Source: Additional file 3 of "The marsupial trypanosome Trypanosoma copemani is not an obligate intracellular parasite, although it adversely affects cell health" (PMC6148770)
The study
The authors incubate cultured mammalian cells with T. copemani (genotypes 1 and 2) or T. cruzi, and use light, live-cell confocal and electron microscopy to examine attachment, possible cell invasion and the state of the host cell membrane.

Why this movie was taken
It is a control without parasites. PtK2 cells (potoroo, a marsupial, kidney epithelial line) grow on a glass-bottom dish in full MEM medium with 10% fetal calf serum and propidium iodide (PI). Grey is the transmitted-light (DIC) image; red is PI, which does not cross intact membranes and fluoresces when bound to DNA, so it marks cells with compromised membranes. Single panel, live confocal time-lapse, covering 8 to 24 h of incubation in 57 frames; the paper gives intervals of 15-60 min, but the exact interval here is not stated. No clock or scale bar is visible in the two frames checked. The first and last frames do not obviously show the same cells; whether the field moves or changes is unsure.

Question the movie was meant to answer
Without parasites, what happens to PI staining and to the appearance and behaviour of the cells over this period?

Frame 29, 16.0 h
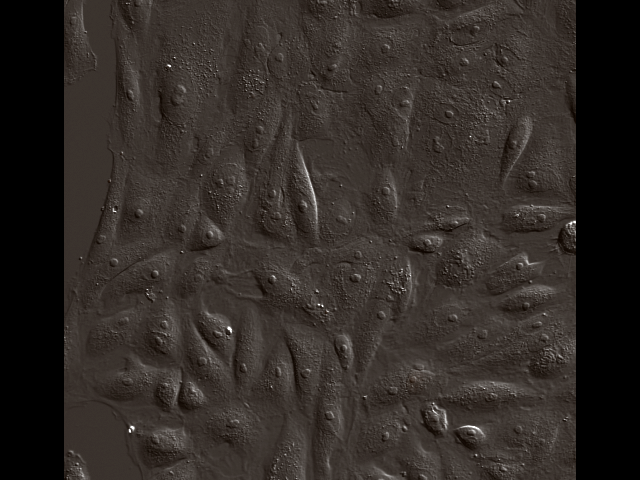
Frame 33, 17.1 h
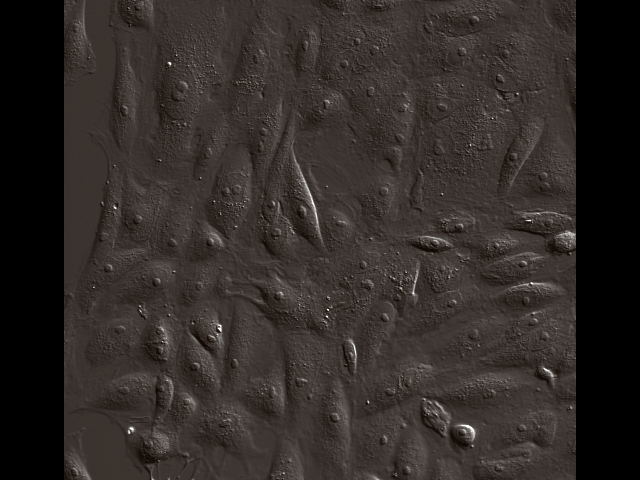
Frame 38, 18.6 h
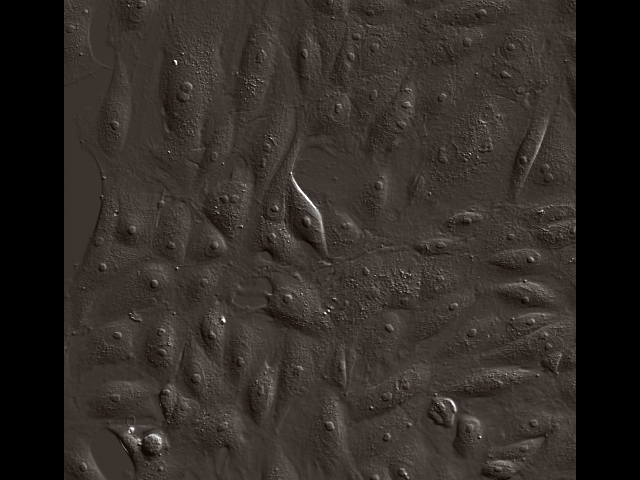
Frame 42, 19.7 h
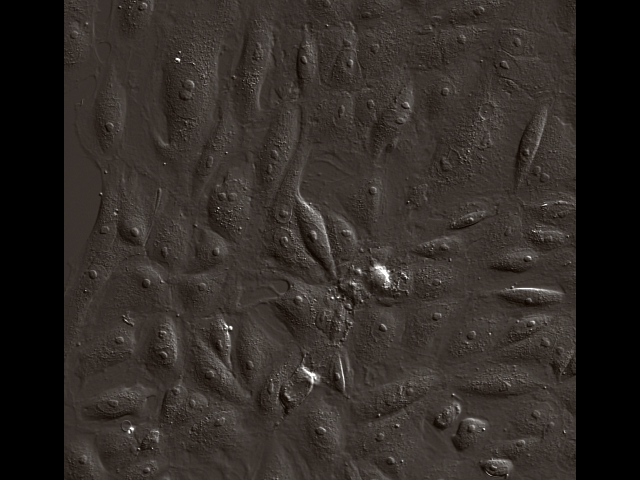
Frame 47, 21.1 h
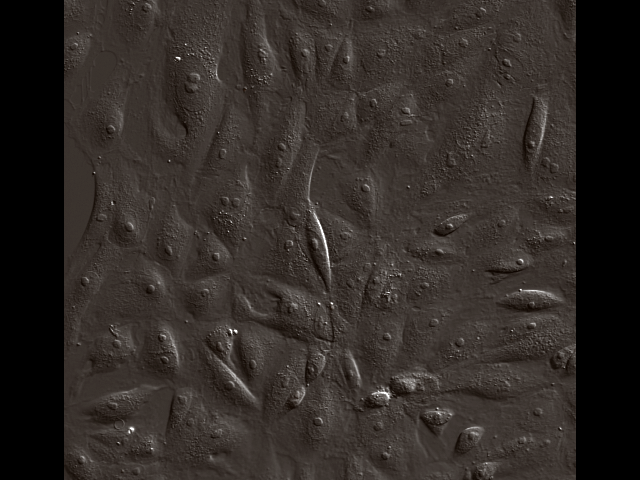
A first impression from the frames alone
Faint PI entry into one nucleus that fades while the cell stays flat and nucleolated. The notes record no stain at 15.7 h, a nucleus-shaped PI signal at 16.0 h, about half of it at 17.1 h and near background by 18.3 h. The nucleus keeps its nucleolus to 20.3 h, and the adjacent partner later appears to divide. A dead nucleus usually keeps filling with PI, so a brief leak that resealed is possible, and it would show that PI positivity does not equal death in this assay. It is the only nuclear uptake recorded in this control. Resealing is inferred: bleaching, focus change or PI-bearing debris over the nucleus could look the same. The signal is too faint to judge on the contact sheets, so this rests on the earlier notes.

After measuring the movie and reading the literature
Healthy-looking cells leak briefly, and one divides
In one film of undisturbed kidney cells, two cells suddenly took up a trace of a dye meant to mark damaged cells and then lost most of it; one of the two divided about three hours later, but whether their membranes really resealed was not tested.

What was not tested comes first. No second dye or calcium signal shows that a membrane closed, no fixed nuclei calibrate bleaching, and there is only one control film.

The signal itself is real. Between 15.7 and 16.0 h the dye excess over one nucleus rises from 0.53 to 2.63, with a null spread near 0.1, then falls with a half-life of about 0.9 h. It has the shape of a nucleus, peaks at the nucleolus and moves with it, while an overlapping nucleus stays dark. Focus did not jump. The cell stays flat and nucleolated to 20.3 h.

The first account needs two changes. This nucleus had already taken up dye at 13.4 h, and weakly near 10.6 h. And a second flat cell turned red at 14.9 h, cleared in about five frames and divided near 18.3 h. Both daughters can be followed by eye to the end, 5.7 h later, one of them compact and rough for a while before flattening. So 2 strong cells show gain and loss, 1 of 2 shows it at least twice and 1 of 2 divides. The first cell's end is not seen.

A scan for abrupt steps gives 12 hits at about ten places, against 3 when time is reversed and 0 when the sign is inverted; all 12 fall by at least 69% of their rise. The eight weaker places may include slow leak-through and are not part of the claim.

The best explanation for the two strong cells is a short leak that stopped. Dye remained outside, yet signal fell. Bleaching may explain part of the fall, but the two cells faded at different rates under the same light. Against this, signals are a few grey levels, the first nucleus keeps a residue, and a compact red particle also faded. The parasite movie is a weaker contrast than I first wrote: strong nuclei persist, but its step scan is the same in both time directions and new onsets there also drop by 29-54% or more. The trigger is unknown.

The paper says control cells take up no dye and plots zero; Figure S1 shows only parasite conditions. Its main comparison is not overturned. The nearest opened work is repeated wounding and survival in MDCK cells. What remains new is uptake and loss without deliberate injury, in two cells of one film. I call it a new case of a known kind. A repeat control with raw channels and a second impermeant dye would decide it.

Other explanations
- Entry stopped and fading is mainly bleaching of the trapped dose: about 25%. Unequal decay rates argue against a single rate; a compact red particle also faded over frames 22-25, which favours bleaching. This rival still needs a closed membrane.
- PI-bearing debris over the nucleus: about 4%. Debris exists (one-frame spots at frames 8 and 9, compact particles at frames 11-24) but is more compact or does not stay with a nucleolus.
- Focus or tint artefact: about 2%. Focus and neighbouring nucleus unchanged; the inverted scan gives 0 hits.
- Slow leak-through or endocytosis at 200 ug/ml PI: about 10% for the two strong cells, whose onset is abrupt; a serious rival for the weak places.
- Early death: about 3% for the frame 25 cell, which divides; about 10-15% for N2, whose end is not seen.
These overlap and do not sum to 100%.

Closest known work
Nearest opened: PMC3413670 (passages). Wounded MDCK epithelial cells survive, and repeated wounds reseal faster. Same: epithelial cells, repeated sublethal wounds. Differs: deliberate wounding, dextran label.
PMC5509797 (passages): HeLa and C2C12 cells wounded by listeriolysin O with PI present; with calcium some cells are PI-negative and presumed resealed. Differs: induced wounds, population readout.
PMC7933147 (passages): leukaemia cells resealing after ultrasound, many later failing. Differs: induced injury, PI as dead stain.
Abstract only: PMC4685271 (reversible PI permeability in a bacterium); PMC9592600 and PMC9622947 (ESCRT repair).
Left as new: no deliberate injury, PI both gained and lost in the same cell, two steps in 1 cell and division after uptake in 1 cell. The search covered titles and abstracts only.

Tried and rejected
- Frames 8 and 9: one-frame spots beside rounded cells; probably debris.
- Compact particles at (294,147) and (98,241): too small for nuclei.
- N1 and N2 as one binucleate cell: only N2 stains, only N1 loses its nucleolus, N2 is seen in place from frame 10. Overlapping cells fit better.
- Repeated steps in a second cell, near (213,338) and (206,334) at frames 24 and 33: possible, but identity not tracked, so not counted.
- Division of N2: not claimed, as the red patch in frames 48-56 cannot be assigned.
- 'Parasite-movie nuclei always stay stained': withdrawn as too strong. The scan there is symmetric in time (14 forward, 16 reversed), and falls of 29-54% or more occur. Apparent transients inspected were moving nuclei, parasites or clumps.

